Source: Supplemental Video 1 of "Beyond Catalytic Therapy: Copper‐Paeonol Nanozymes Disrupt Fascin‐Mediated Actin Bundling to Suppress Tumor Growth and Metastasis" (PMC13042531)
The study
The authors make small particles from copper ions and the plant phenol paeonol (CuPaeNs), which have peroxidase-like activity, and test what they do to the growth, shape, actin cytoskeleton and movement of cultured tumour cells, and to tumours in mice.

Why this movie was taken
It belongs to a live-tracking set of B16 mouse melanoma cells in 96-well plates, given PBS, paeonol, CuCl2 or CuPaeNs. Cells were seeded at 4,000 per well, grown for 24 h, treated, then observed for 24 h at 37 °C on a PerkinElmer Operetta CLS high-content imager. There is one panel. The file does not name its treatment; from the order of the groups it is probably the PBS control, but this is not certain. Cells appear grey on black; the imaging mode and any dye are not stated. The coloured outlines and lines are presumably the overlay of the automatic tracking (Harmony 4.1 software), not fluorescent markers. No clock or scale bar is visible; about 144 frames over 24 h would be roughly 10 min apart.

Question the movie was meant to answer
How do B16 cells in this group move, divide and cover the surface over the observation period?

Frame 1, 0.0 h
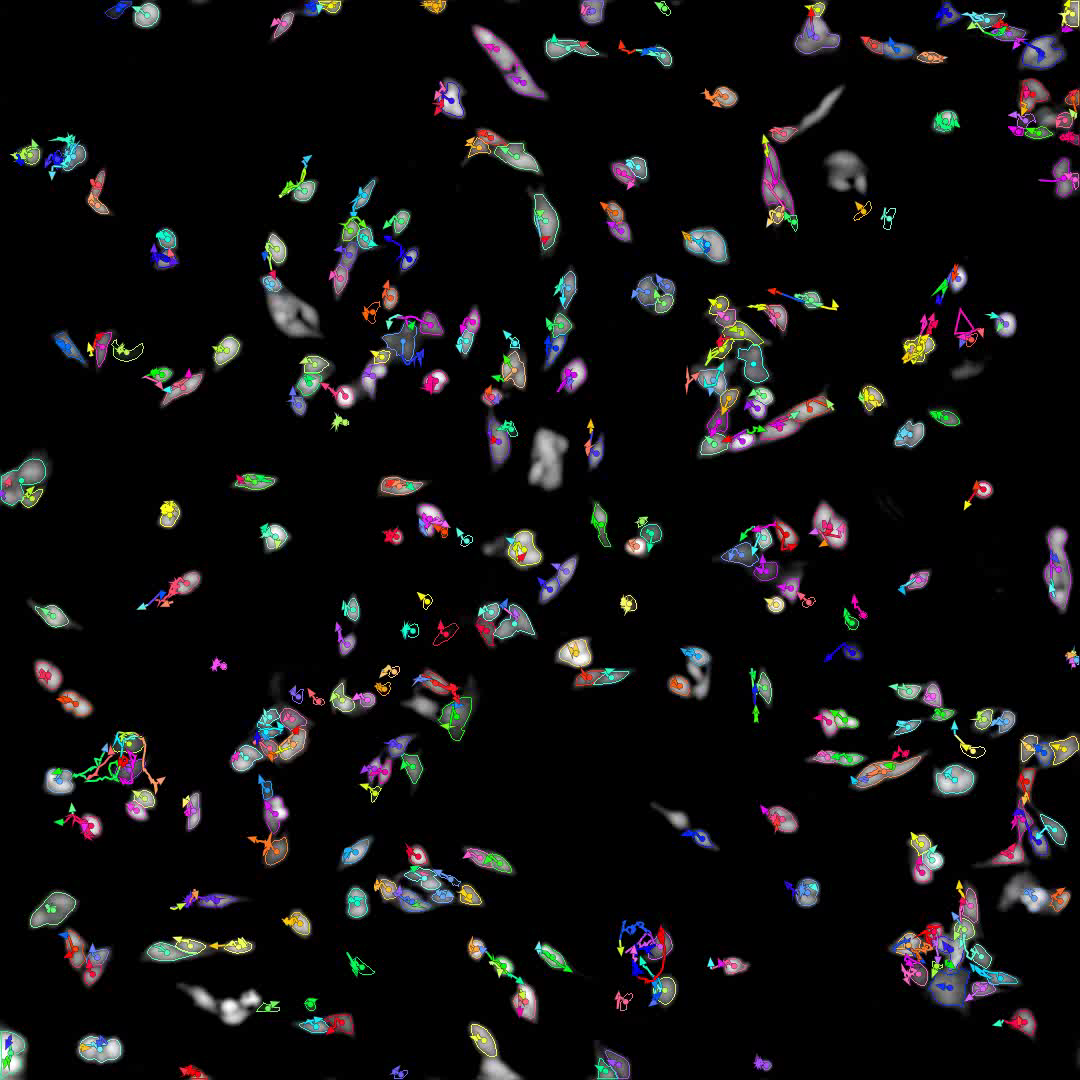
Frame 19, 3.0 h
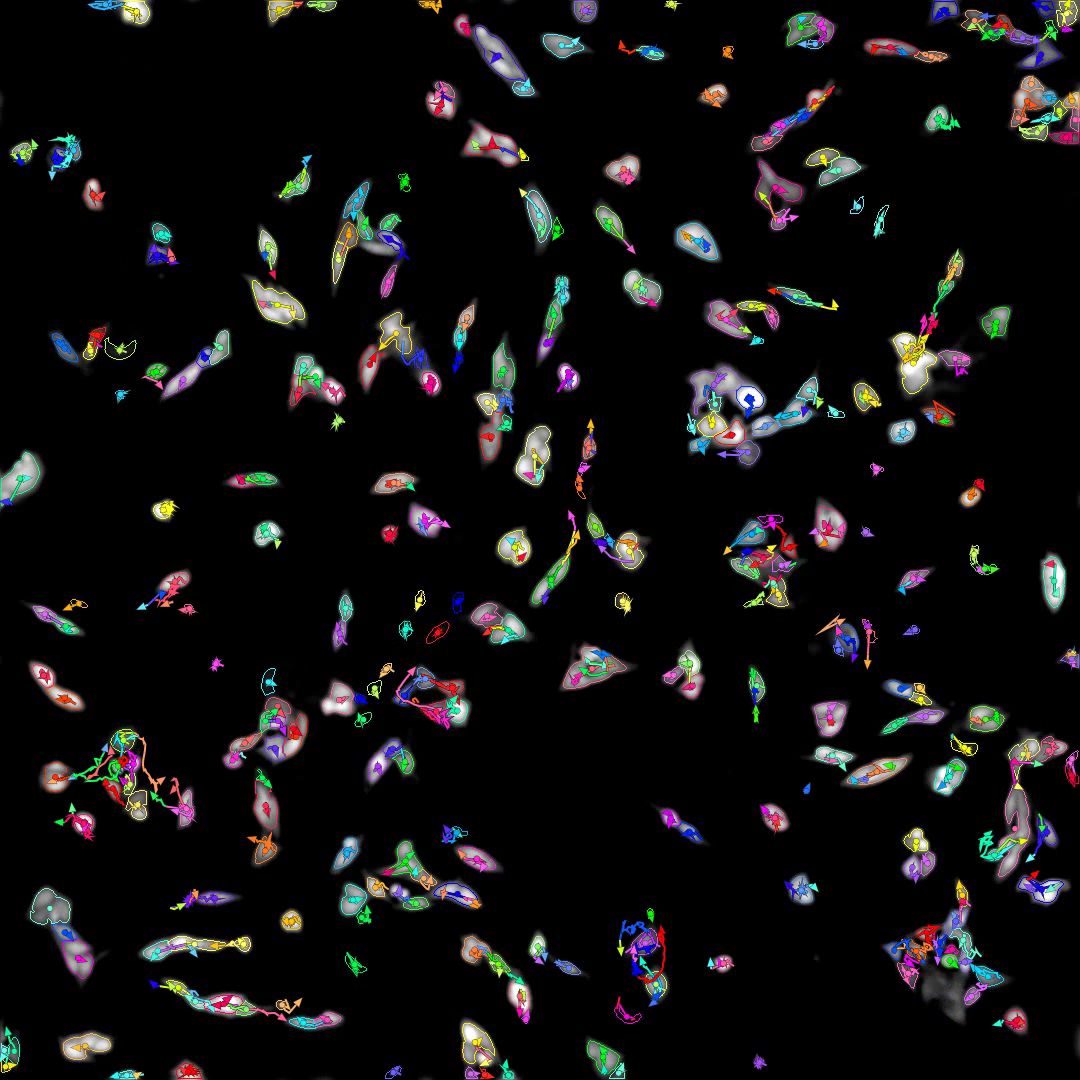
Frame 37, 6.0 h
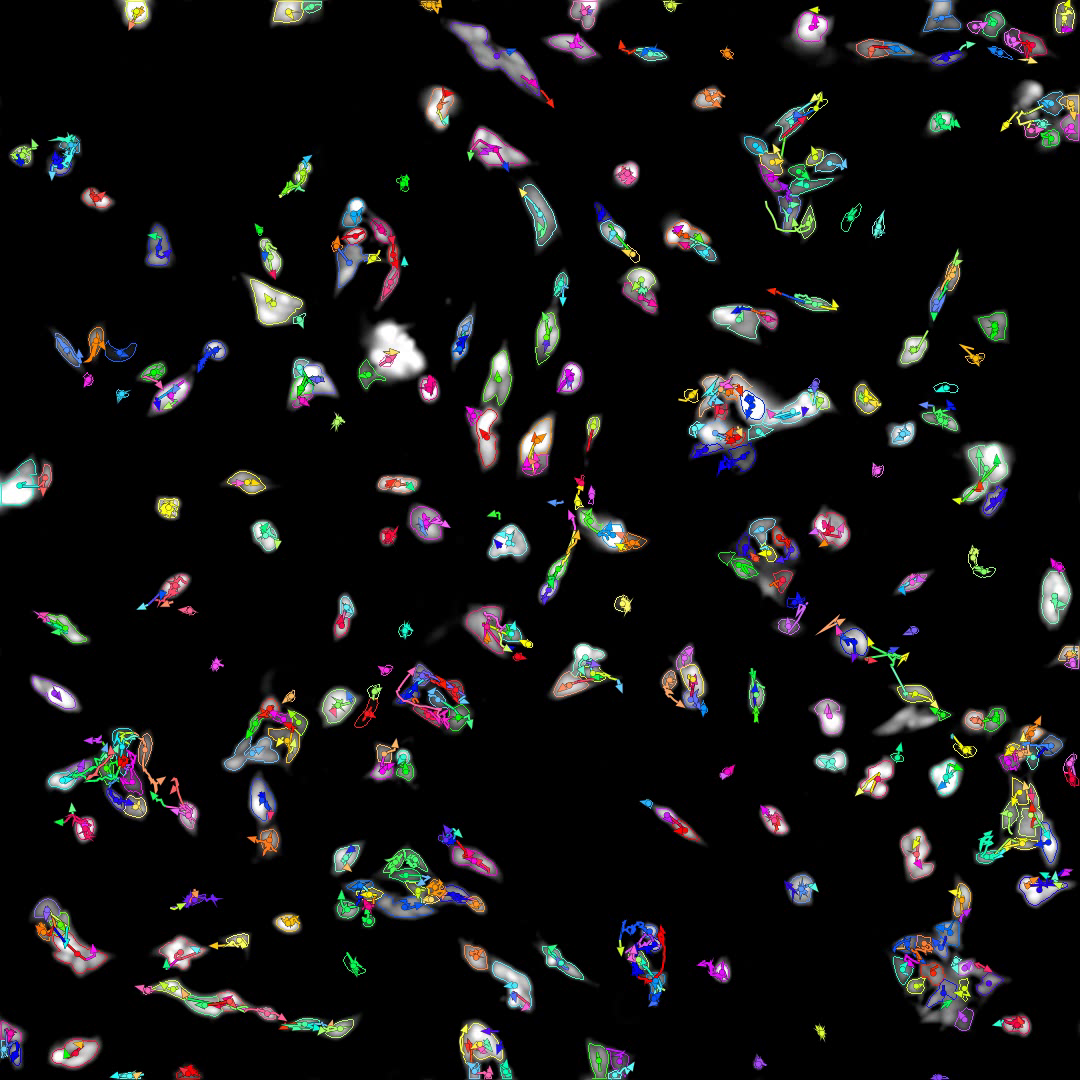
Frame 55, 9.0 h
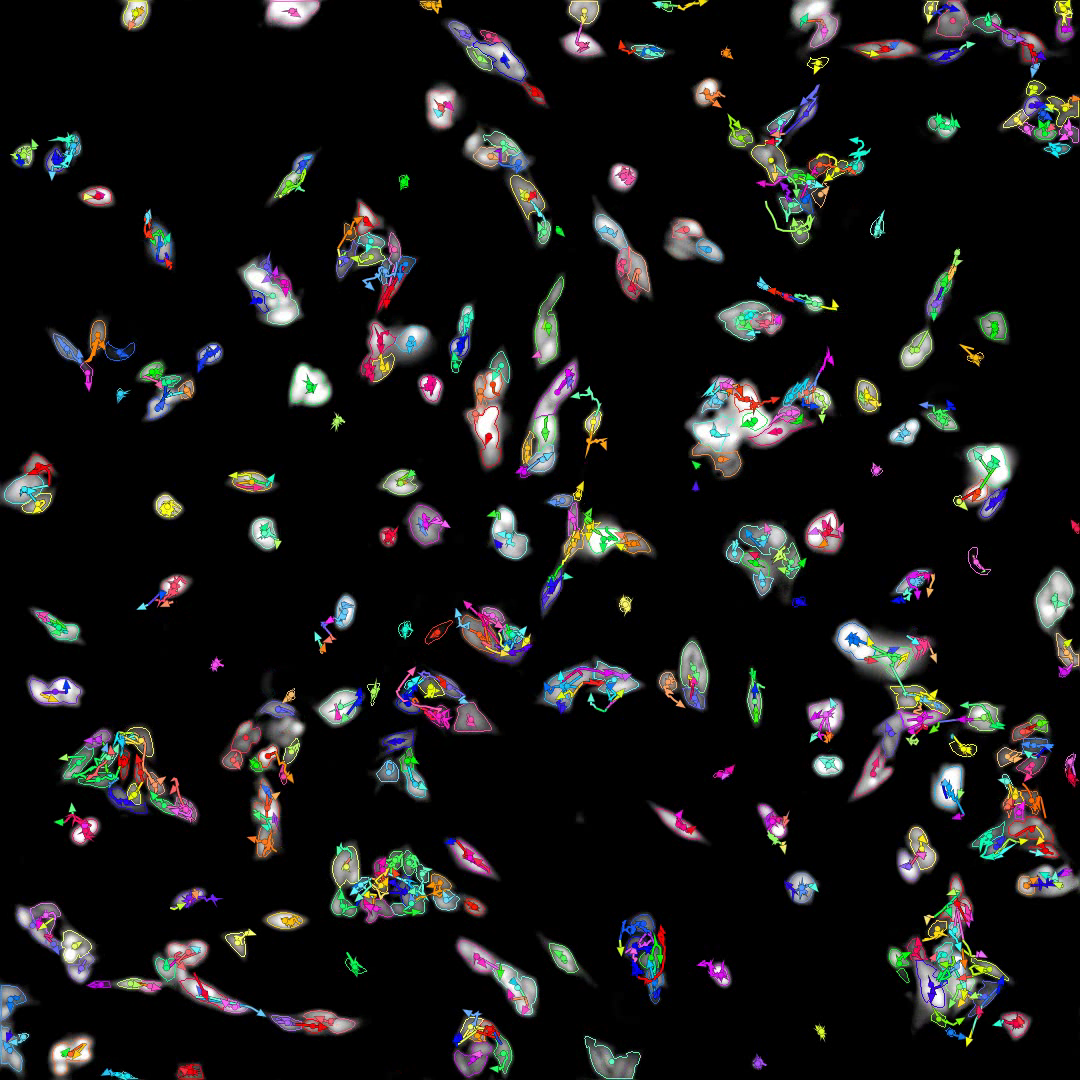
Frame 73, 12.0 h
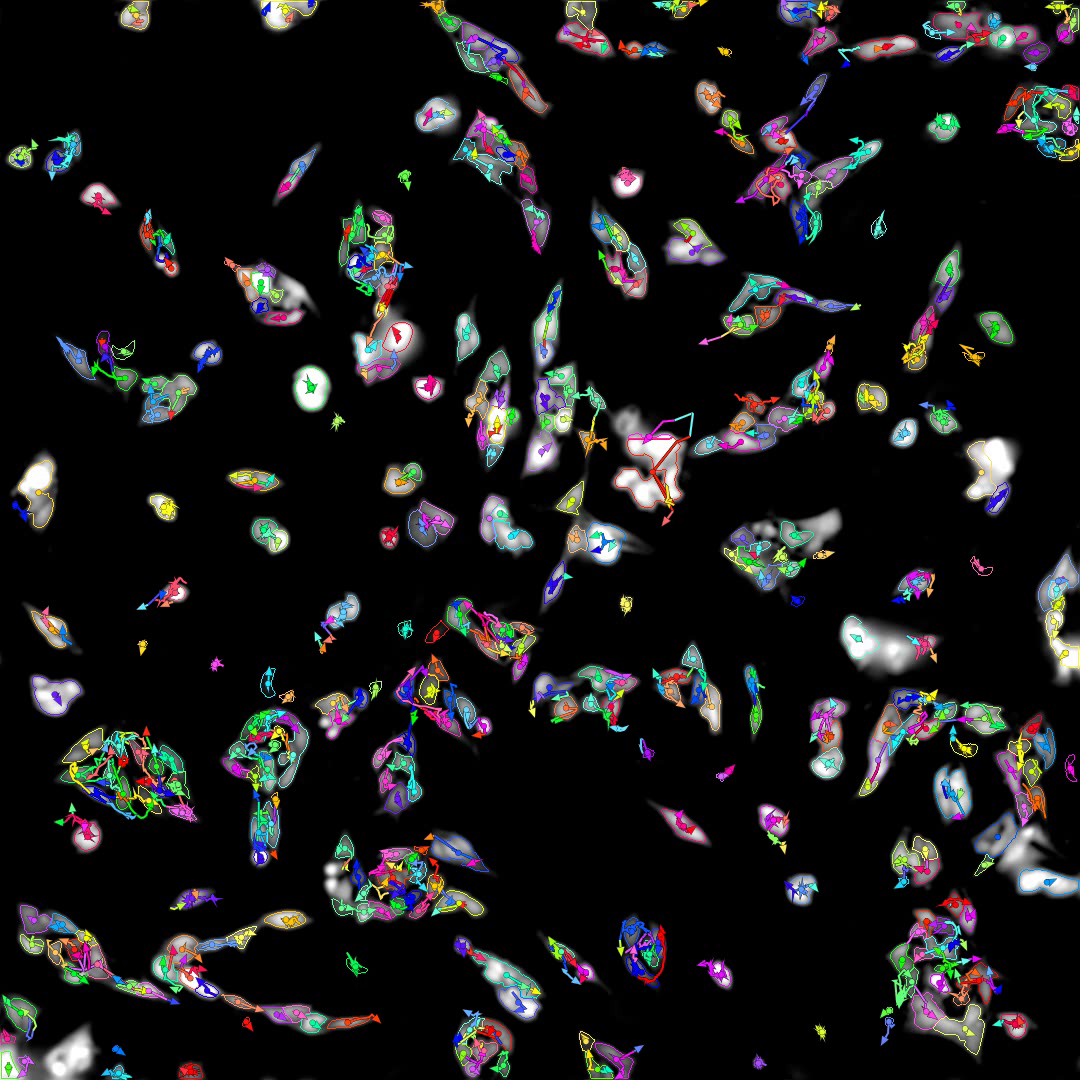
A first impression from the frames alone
Growth looks neighbour-dependent: groups expand into networks while several isolated cells hardly change in 24 h. Seen: areas that begin with clusters (lower left, lower right, upper right) become dense patches, while several lone bodies remain small for most of the movie, including a small oval body between the central group and the lower-right network and a vertical spindle just below it. Established: cells at low density can lack secreted or contact-derived growth support. Inference: either neighbours promote division, or fast-dividing lineages had already made the groups before imaging and slow lineages stayed single, which would be inherited division-rate variation. At least some near-isolated bodies do divide (around 4-6 h and 13-15 h), so isolation is not an absolute block.

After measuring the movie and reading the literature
No clear growth penalty for lone melanoma cells
Groups of melanoma cells grow into dense patches, but of 16 well-separated small bodies none could be shown to stay single for 24 hours, and their growth did not differ measurably from that of crowded small bodies; a modest difference could still be hidden.

The tests that would settle this could not be run: nuclear counts, lineage trees with sister correlations, and seeding at controlled density. What follows is area, peak and by-eye evidence from one field per condition.

The first reader saw clusters grow into networks while lone bodies stayed small, and suggested that neighbours help B16 cells divide or that slow lineages stay single. The growth of groups is plain: area rises 2.9-fold and brightness peaks 2.8-fold. The contrast with lone cells is much weaker than it looks.

I took the 16 small islands at least 40 px from any neighbour and viewed each at seven times. Nine become several bodies or lobes without obvious incomers, three increase but may have received cells, four cannot be assigned, and none is a clear failure to increase. Four of the nine do stay compact for 15-20 h, so the impression was fair for much of the movie. Of the two named examples, the oval is a tracker outline over almost no grey signal, and the spindle separates into two by 10-12 h.

Following each island's territory, isolated small islands grew 3.18-fold and crowded ones 3.35-fold (16 and 43 islands); the log2 ratio is -0.08, interval -0.72 to 0.60. Sparse tiles gained no less, proportionally, than dense ones, though regression to the mean also pushes that way. The same method sees the weak growth in Video 2.

Several results go the other way. Labels were lost for 23 islands, 21 of them in the smallest class, so the comparison by island size is weak. With lost labels included, peak growth rises with island size in two movies; without them it does not. Videos 2 and 3 lean towards slower isolated cells, not significantly. Power was 0.37 for a half-doubling deficit. Early and late growth are uncorrelated, but label errors could hide inheritance.

So neighbour dependence is not supported, but not excluded below about 0.7 doubling. The simplest reading is that larger starting groups add more cells, spread and merge. Mechanism is untested.

The paper plots only well-level measures. Fig 3M shows that this movie is the paeonol group, not PBS. Cooperation at low density is already published in breast cancer and glioblastoma lines (PMC6695196; PMC8923455), while a melanoma colony study found similar proliferation across its conditions (PMC4671693). Nothing new remains beyond an underpowered null.

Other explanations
1. Neighbours promote division. For: peak growth v start size with lost labels included; Videos 2 and 3 lean this way. Against: no effect in main or Video 4; sub-linear tile growth. The interval in main allows a deficit up to about 0.7 doubling. About 12%.
2. Inherited slow and fast lineages. For: growth varies widely between islands and four isolated bodies stay compact for 15-20 h. Against: early v late island growth rho 0.01 main, 0.04 Video 4, -0.01 Video 3, 0.16 (p=0.12) Video 2; label error would hide a link, so this is weak. Sister-cell correlation is the needed test and could not be run. About 8%, and it can coexist with the best explanation.
3. Crowding slows the largest islands: >=2400 px fold 2.04 in 9 islands; confounded by falling area per cell (Fig 3K) and blurred boundaries. Not separated.
4. Cells migrating into groups: seen in places (#17, 19, 38), not measured.

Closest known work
PMC6695196 (opened, passages): BT-474 breast cancer cells seeded at very low number; birth rate rises with cell number. Same question, controlled seeding; no such signal resolved here. PMC8923455 (opened, passages): model plus three glioblastoma lines at 125-4000 cells/well; Allee model fits better than logistic. Different cells, medium and design. PMC4671693 (opened, passages): MM127 melanoma colonies, proliferation rate approximately the same over conditions; population counts, not per-founder growth. Nothing is left as new beyond an underpowered null in B16.

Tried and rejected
Counting Harmony centroid dots: also counts arrows and track vertices. First propagation run returned nothing; rewritten. Grey threshold without closing fragments dense areas. My earlier statement that 'nearly all of 24' isolated bodies multiply was replaced by the 16-body count in a check. Duplicate frames 73/74 and 145/146, harmless. Tests that could not be run: nuclear counts (no nuclear channel), full lineage trees and sister correlations (overlay hides cells), conditioned medium and controlled seeding.

